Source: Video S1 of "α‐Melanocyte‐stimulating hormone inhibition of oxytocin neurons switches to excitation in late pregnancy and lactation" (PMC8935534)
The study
The authors record oxytocin and vasopressin neurons in anaesthetised non-pregnant, late-pregnant and lactating rats during α-MSH administration, and use reporter cells on brain slices to test for oxytocin secretion from somata and dendrites.

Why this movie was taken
It is the example recording for the slice experiments, apparently from a non-pregnant rat. "Sniffer" cells (CHO cells expressing human oxytocin receptor and a calcium indicator) lie on a live slice containing the paraventricular nucleus. Green is calcium-dependent fluorescence, brighter when calcium rises; the methods name both R-GECO and Fluo-5F, so the indicator is unclear. Left: confocal image with five coloured circles marking measured cells. Right: initially blank, later F/F0 traces in matching colours, with bars of 0.1 F/F0 and 10 s; a green arrow and a label mark the 1 µM α-MSH bolus (about 0.1 µM on the slice). Acquired at 4 Hz; playback speed not stated. Scale bar 50 µm.

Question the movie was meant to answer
Does sniffer cell fluorescence change after α-MSH, and if so in which cells, when and for how long?

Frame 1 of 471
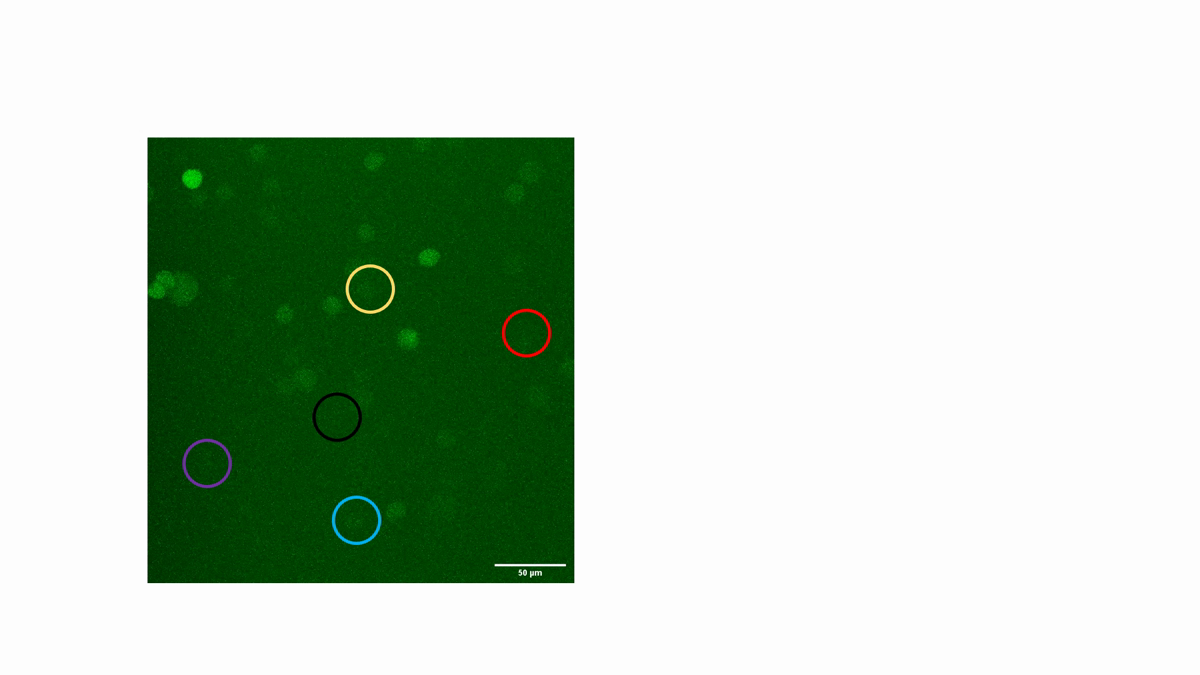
The preparation pairs a living oxytocin source with a cellular detector. In the slice beneath, magnocellular neurons of the paraventricular nucleus store oxytocin in dense-core vesicles, in their somata and dendrites as well as in their pituitary terminals. Work in the related supraoptic nucleus showed that α-MSH, probably through melanocortin-4 receptors, mobilises intracellular calcium in oxytocin neurons and triggers dendritic release even while it suppresses their firing. The neurons are not labelled here; the round, scattered cells are the CHO sniffers lying on top. Oxytocin reaching a sniffer should activate its Gq-coupled receptor, generate IP3 and release calcium from the endoplasmic reticulum, raising indicator fluorescence. The α-MSH bolus will therefore ask whether the tissue secretes oxytocin close to each sniffer, though a direct effect of the peptide on CHO cells would have to be excluded by controls.

For now the detectors appear to be at rest: all five circled cells are barely distinguishable from background, consistent with low cytosolic calcium, and no trace or drug label has appeared. A few uncircled cells are already brighter, but one frame cannot separate raised calcium, perhaps in stressed cells, from heavier indicator loading, so they are not evidence of oxytocin.

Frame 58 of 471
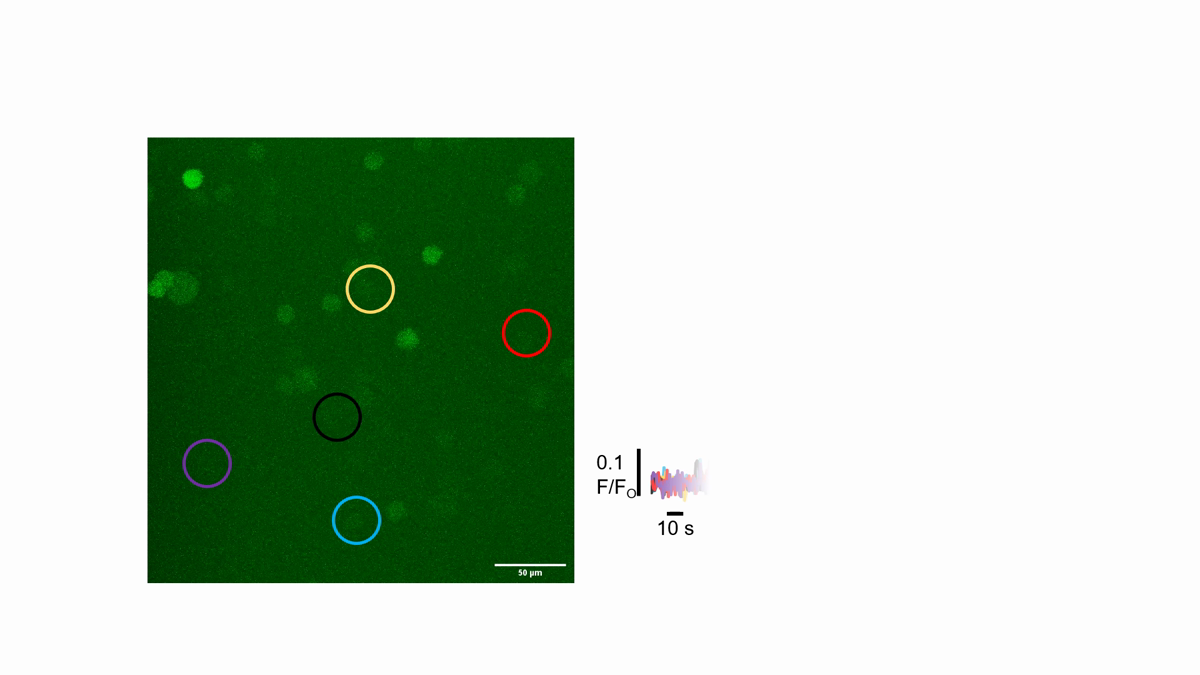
The sniffers are still at rest, which sets the pre-drug baseline: whatever oxytocin the slice releases spontaneously is not driving a clear calcium response in the five measured cells. Their traces, now about 30 s long by the time bar, overlap and fluctuate by less than about 0.1 F/F0 with no shared rise, and the circled cells remain as dim as the background. Because such dim cells give few photons, much of this jitter is probably detection noise, so a small calcium signal could be hidden in it. One trace, apparently the black-circled cell's, turns upward at its newest, still-fading end. With no α-MSH label yet, this could be noise or the start of a spontaneous calcium rise, and only the following frames can tell.

The brighter uncircled cells hold steady, which argues against brief calcium transients and fits heavier indicator loading or persistently high calcium.

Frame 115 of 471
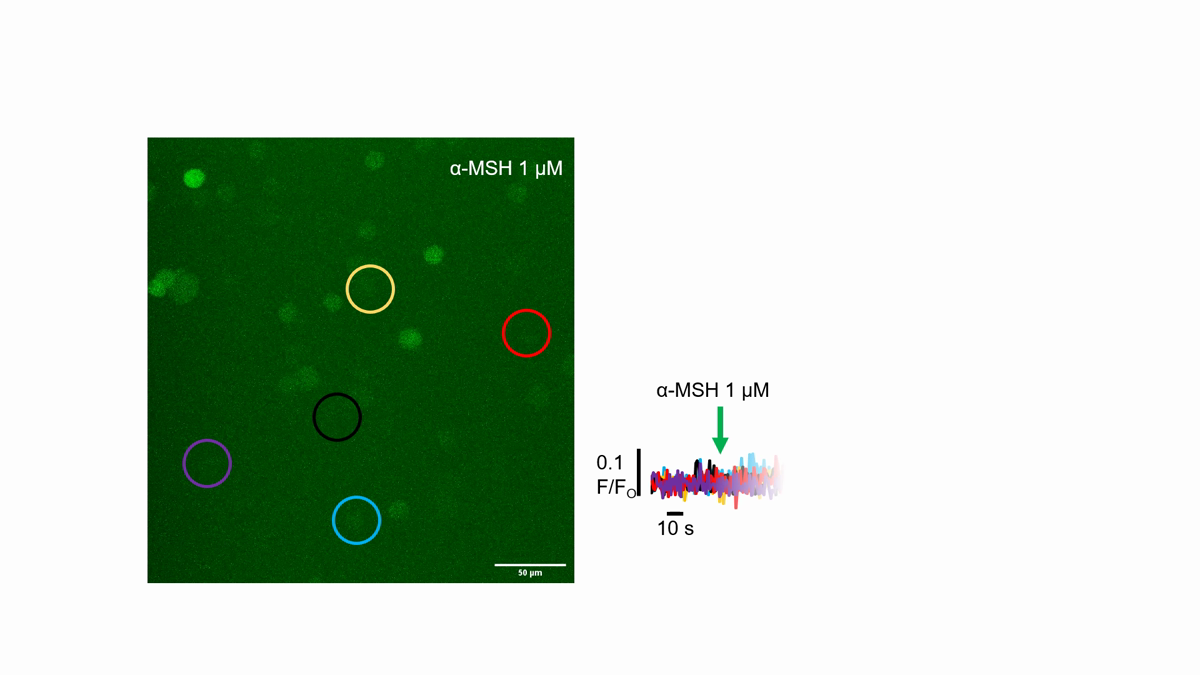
The sniffers have not yet given a convincing response to α-MSH: about 35-40 s of trace have followed the bolus, and the five cells still overlap near baseline with no shared rise. All the circled cells stay dim. The cell circled in light blue drifts upward from roughly 15-20 s after the arrow, but only by about 0.05 F/F0. The black-circled cell made a rise of similar size before the drug and then fell back, so the upturn noted earlier preceded α-MSH, and the light-blue one cannot yet be called oxytocin detection.

A delay is plausible. The peptide must mix into the bath and penetrate the slice, the neurons must mobilise calcium and exocytose vesicles, and oxytocin must then diffuse up to a sniffer at sufficient concentration. The absence of a prompt, synchronous jump also argues against a strong, immediate effect of α-MSH or of the bolus itself on the CHO cells. The brighter uncircled cells remain steady too.

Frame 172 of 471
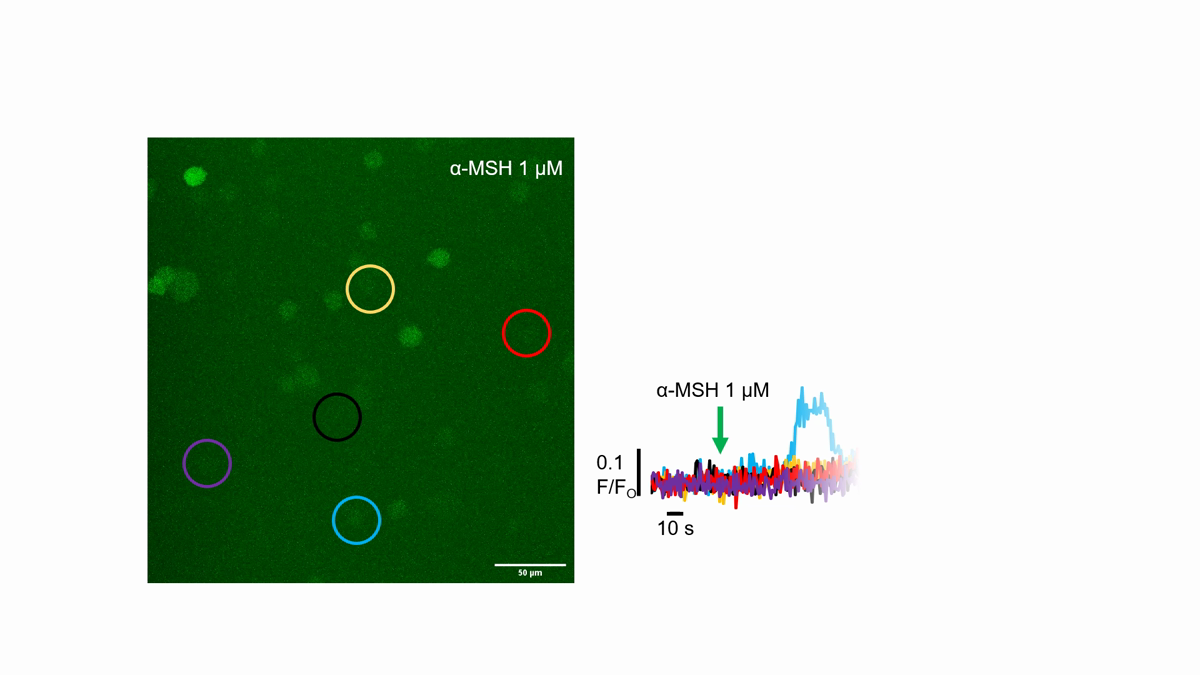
One sniffer, the light-blue-circled cell, has now had a clear calcium transient, the first well above noise. It begins roughly 40-45 s after the bolus, climbs within several seconds to about 0.2 F/F0, holds a slightly lower plateau, then falls toward baseline, about 30-35 s in all. A fast rise with a plateau fits IP3-driven store release, probably sustained by continued receptor occupancy or calcium entry; the fall would follow as pumps clear calcium and oxytocin disperses or its receptor desensitises.

The other four cells show no comparable event, though the yellow- and red-circled traces may be edging upward. A lone responder suggests oxytocin reached threshold only locally, perhaps near an active soma or dendrite, and argues against a uniform direct action of α-MSH on CHO cells. A spontaneous transient is still possible. Slight cell shifts could perturb such a dim measurement, but less readily produce this rise, plateau and recovery.

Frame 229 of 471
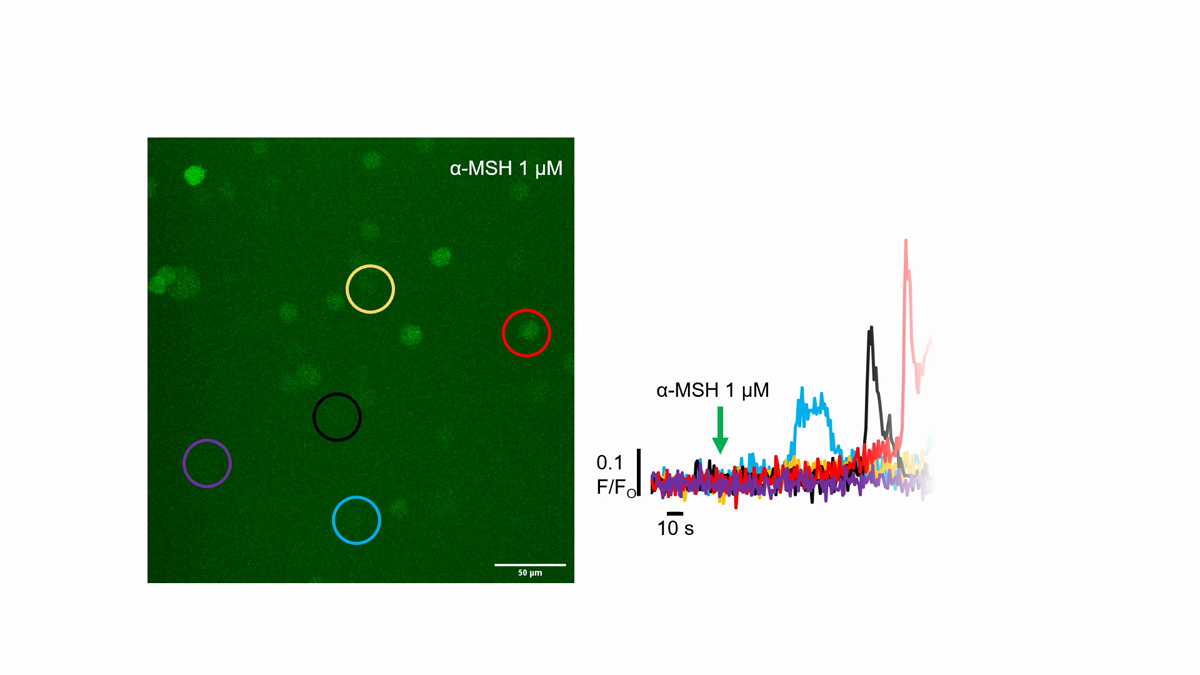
Two more sniffers have now responded, so calcium signals are spreading through the population as separate events rather than one shared wave. The black-circled cell spikes about 85-90 s after α-MSH, reaching roughly 0.3 F/F0 and returning near baseline within about 25 s; the cell itself brightened and dimmed again during this interval. The red-circled cell follows at about 110 s: its trace creeps to about 0.08, then jumps to roughly 0.5 F/F0. It falls only partway before rising again, and the cell is now visibly brighter inside its circle. A creep before a jump would suggest that IP3 built to a threshold for regenerative store release, but the cell itself brightens little before the jump, so the creep is less certain than the jump. The second rise may be an oscillation under continued receptor stimulation.

The staggered onsets and different shapes fit patchy, asynchronous oxytocin release, though sniffer sensitivity may also vary. Three responders after the bolus and none before weaken the spontaneous explanation, but the roughly 40 s baseline is shorter than these delays. The purple-circled cell stays flat, and the yellow-circled cell is at most slightly raised.

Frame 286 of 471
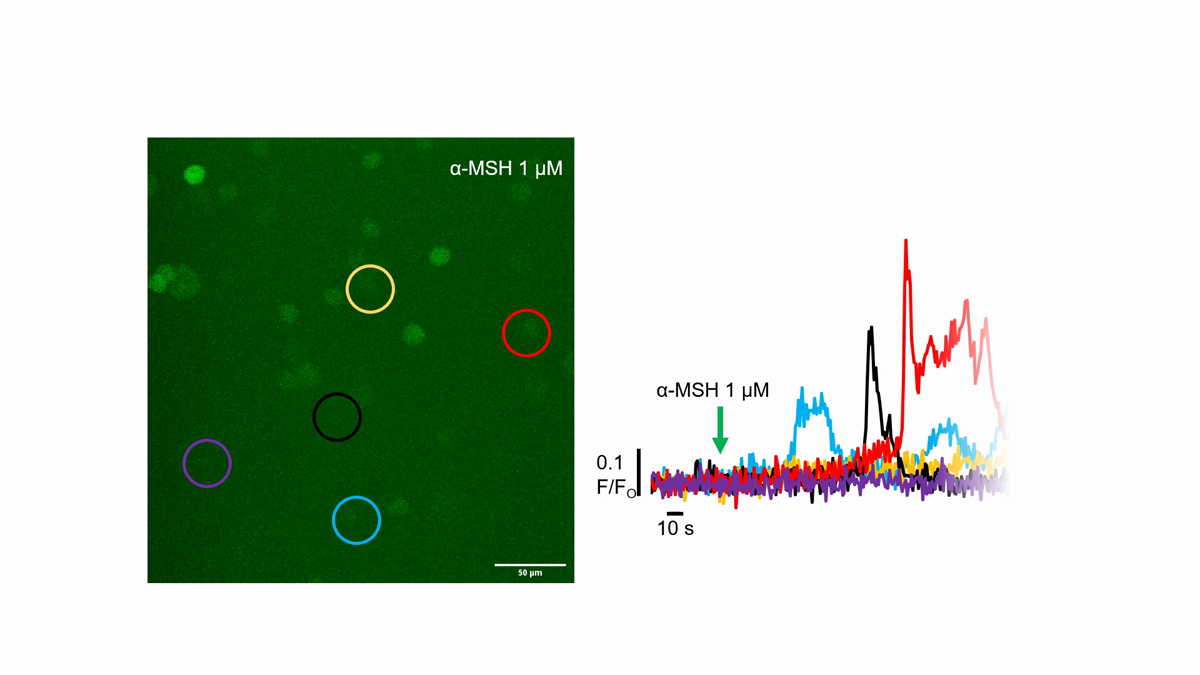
The sniffers are now signalling in sustained and repeated forms. The red-circled cell kept its calcium raised for about a minute: after the first spike its trace held a plateau near 0.25-0.3 F/F0, climbed to two further peaks about 150 and 165 s after α-MSH, then dropped steeply toward baseline. The cell itself still glows clearly inside its circle, below its first peak, because the images run about 20 s behind the traces here and still show the sustained phase. Peaks on a plateau support the oscillation suggested earlier, with repeated IP3-driven store release probably sustained by calcium entry.

The light-blue-circled cell fired again about 125 s after the bolus, reaching only about 0.12 F/F0 over roughly 30 s, and may now be starting a third rise. It therefore had not fully desensitised; partial desensitisation, incomplete store refilling or less oxytocin could explain the smaller response. Repeated release nearby and the sniffer's own oscillations both remain possible.

The black-circled cell has stayed quiet since its single spike, the purple-circled cell remains flat, and the yellow-circled cell is raised by only about 0.05, so responses remain cell-specific.

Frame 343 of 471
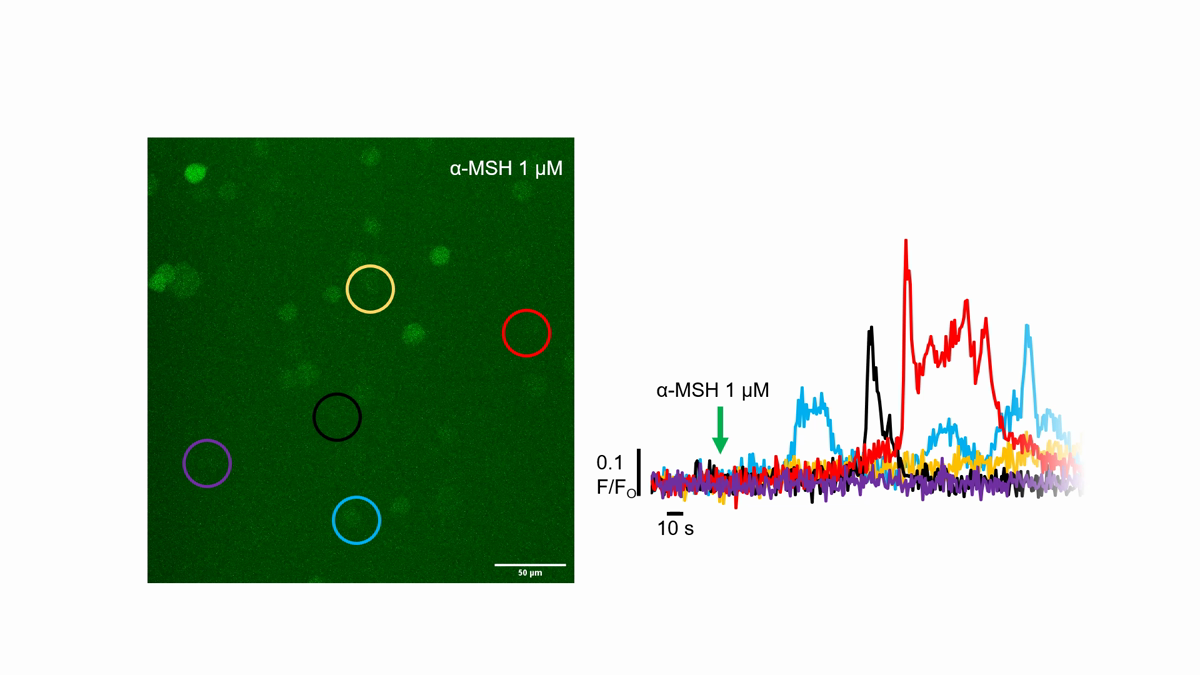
The light-blue-circled sniffer has given its third and largest calcium response while the red-circled cell recovers. Its calcium crept up from about 170 s after α-MSH, jumped to roughly 0.35 F/F0 near 190 s, fell within seconds to about 0.15, and is now declining slowly. This creep and jump echo the red-circled cell's response and again suggest IP3 building to a regenerative store-release threshold. The size of this response shows that partial desensitisation or incomplete store refilling, offered earlier for the weak second rise, was at most temporary; varying local oxytocin or the sniffer's own oscillations now fit better.

The red-circled cell lost its last calcium elevation gradually, through a low tail to near baseline, probably as pumps cleared it. Its fall during the light-blue rise argues against a shared bath or focus change. The yellow-circled cell has edged toward 0.1 F/F0 without a spike, possibly weak receptor drive or drift. The black- and purple-circled cells remain flat.

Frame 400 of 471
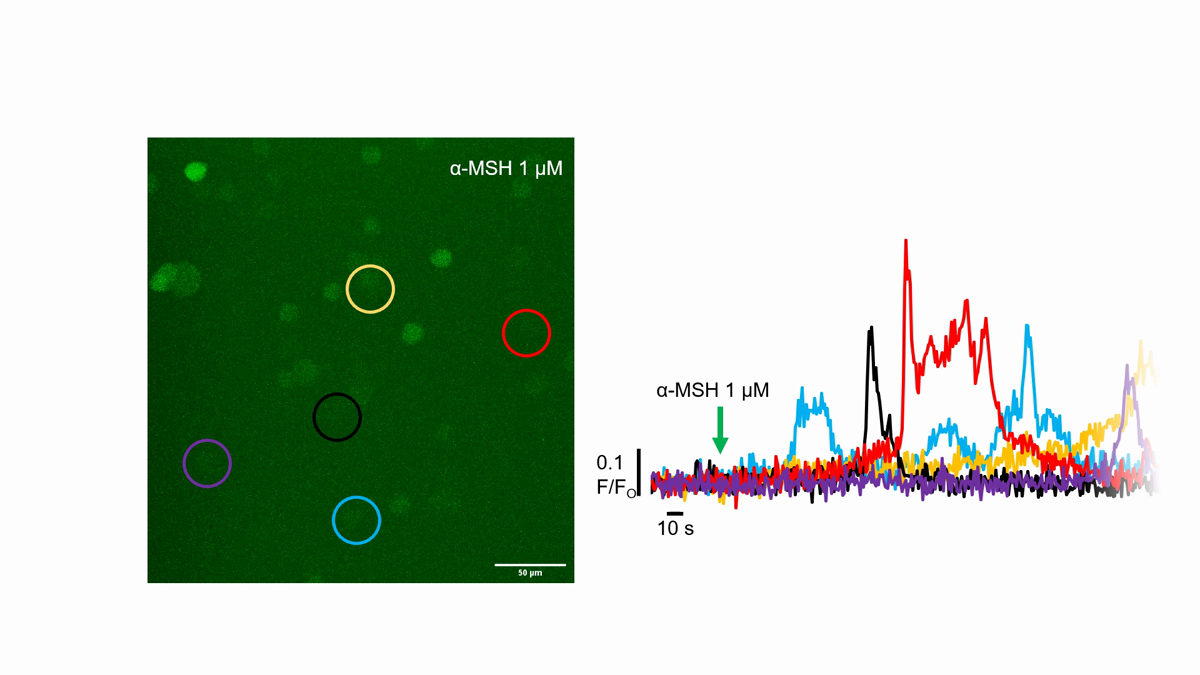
The last two measured sniffers have now responded, so all five have shown calcium transients after α-MSH. The yellow-circled cell's slow creep resumed, reaching about 0.15 F/F0 before steepening to roughly 0.3 near 260 s after the bolus. This now favours weak, accumulating receptor drive over the drift considered earlier, with IP3 eventually crossing the store-release threshold. The purple-circled cell rose from a flat baseline to about 0.25 F/F0 near 250 s and was nearly back within about 25 s, resembling the black-circled cell's single spike.

These two rises lie close in time but differ in shape, while the black-circled cell stays flat and the light-blue one has settled near baseline, so a shared artefact is unlikely. Onsets from about 40 to 240 s fit slow, patchy oxytocin release and diffusion, with variable sniffer sensitivity. However, the measured cells may have been chosen as responders, and only receptor-blocked or receptor-free controls could establish that oxytocin is the trigger.

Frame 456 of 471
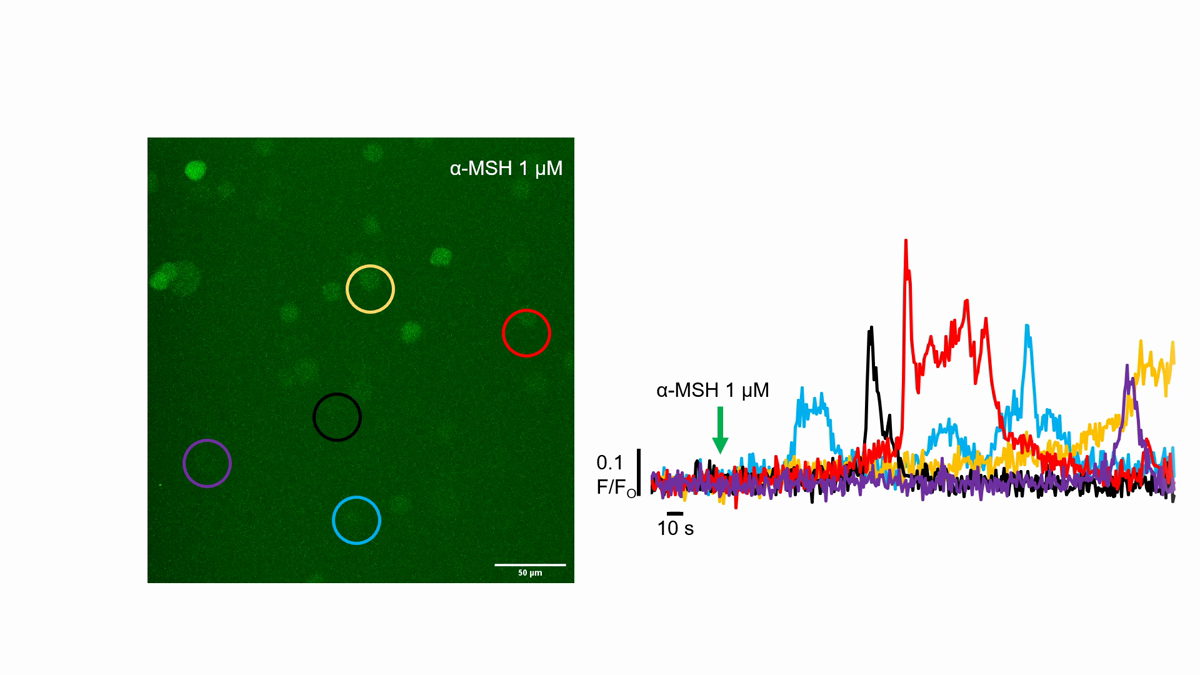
Two sniffers hold raised calcium at the end of the record, about 280 s after α-MSH, whereas the purple-circled cell has fully recovered. After its slow creep and final jump, the yellow-circled cell's trace fluctuates around 0.25 F/F0 for roughly 20 s without clear decay. A sustained plateau fits continued receptor occupancy, with calcium entry probably supporting store release, as proposed for the red-circled cell. How long it would last is unknown. The purple-circled cell's complete fall suggests a brief oxytocin pulse or quick desensitisation there.

The red-circled cell has fired a second time, about 260-265 s after α-MSH and roughly 90 s after its first long elevation ended. It brightened abruptly to at least half the strength of its first peak, fell within several seconds, and remains above its resting level. Its trace shows only a bump of about 0.1 F/F0, probably an underestimate because the cell has drifted several micrometres and now lies partly beneath the edge of its circle. A second abrupt rise shows that its receptors and stores had recovered enough to respond, either to renewed oxytocin or through the sniffer's own oscillation. The black- and light-blue-circled cells stay near baseline.

Detection thus ranges from a single spike to repeated responses and plateaus, pointing to prolonged, locally varying oxytocin secretion from the slice, if controls confirm oxytocin as the trigger.

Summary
Magnocellular oxytocin neurons can release peptide from somata and dendrites as well as pituitary terminals. Here CHO sniffers on the paraventricular slice report it indirectly: oxytocin should activate their Gq-coupled receptors, produce IP3 and release stored calcium. The neurons and the peptide are not seen.

For about 40 s before α-MSH, the five measured sniffers stayed near baseline. After the bolus they responded separately. The light-blue-circled cell rose at about 40-45 s and again near 125 and 190 s. The black-circled cell spiked once, peaking near 90 s. The red-circled cell jumped to about 0.5 F/F0 near 110-115 s, stayed raised for about a minute, and fired again near 260-265 s. The purple-circled cell spiked near 250 s, and the yellow-circled cell, after a long creep, reached a plateau near 260 s that lasted to the end, about 280 s. Slow, local oxytocin release probably explains this pattern, with differences in sniffer sensitivity also contributing.

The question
Yes: all five measured sniffers show increased fluorescence after α-MSH, with onsets from about 40 to 240 s. Elevations last from about 25 s to over a minute, and those of the yellow- and red-circled cells are cut off by the end of the record. Frame 115 shows baseline and no prompt response; frames 229, 343 and 456 show the successive transients in the traces. The cells themselves confirm them: light-blue (frames 130-155 and near 332), black (near 192), red (near 225 and 436), purple (near 420) and yellow (from about 428) each brighten inside their circles. From about frame 115 the traces run increasingly ahead of the images, by about 35 s at frame 400. The red-circled cell's last response is stronger in the image than in its trace, probably because the cell drifted beneath its circle.

The movie answers timing and duration clearly for these cells, but the wider question only partly. Sixteen clearly visible uncircled cells show no comparable transient, so a minority of the sniffers responded and the circled ones were probably chosen as responders. Neither causation by α-MSH nor oxytocin's identity is established without controls. Vasopressin, also made in this nucleus, is one alternative: similar CHO sniffers responded to it with an EC50 of 12.1 nM, against 1.5 nM for oxytocin (PMC4224401).

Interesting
1. The yellow-circled cell, and the light-blue-circled cell before its third rise, crept upward before jumping, in both trace and image. The red-circled cell's creep is clear only in its trace. Oxytocin may accumulate until IP3 crosses a store-release threshold. I am fairly sure of the first two creeps, less of the cause. Stepped oxytocin doses on sniffers without a slice, with and without IP3-receptor block, would test it.

2. Cells roughly 75 µm apart (black- and light-blue-circled) began responding about 40-45 s apart, and onset order shows no obvious wavefront. Free peptide diffusion should probably cover that distance sooner, suggesting separate release sites, but unequal sensitivity is equally possible. Labelling oxytocin neurons, mapping onsets against them, then calibrating each sniffer with oxytocin would distinguish these.

3. Response forms differ: single spikes, repeated rises and plateaus. These could mirror release patterns or be the sniffers' own calcium oscillations. I am sure of the difference, unsure of its origin. Constant oxytocin on isolated sniffers would reveal intrinsic oscillations; adding a receptor antagonist or removing external calcium during a plateau would test continued drive and calcium entry.

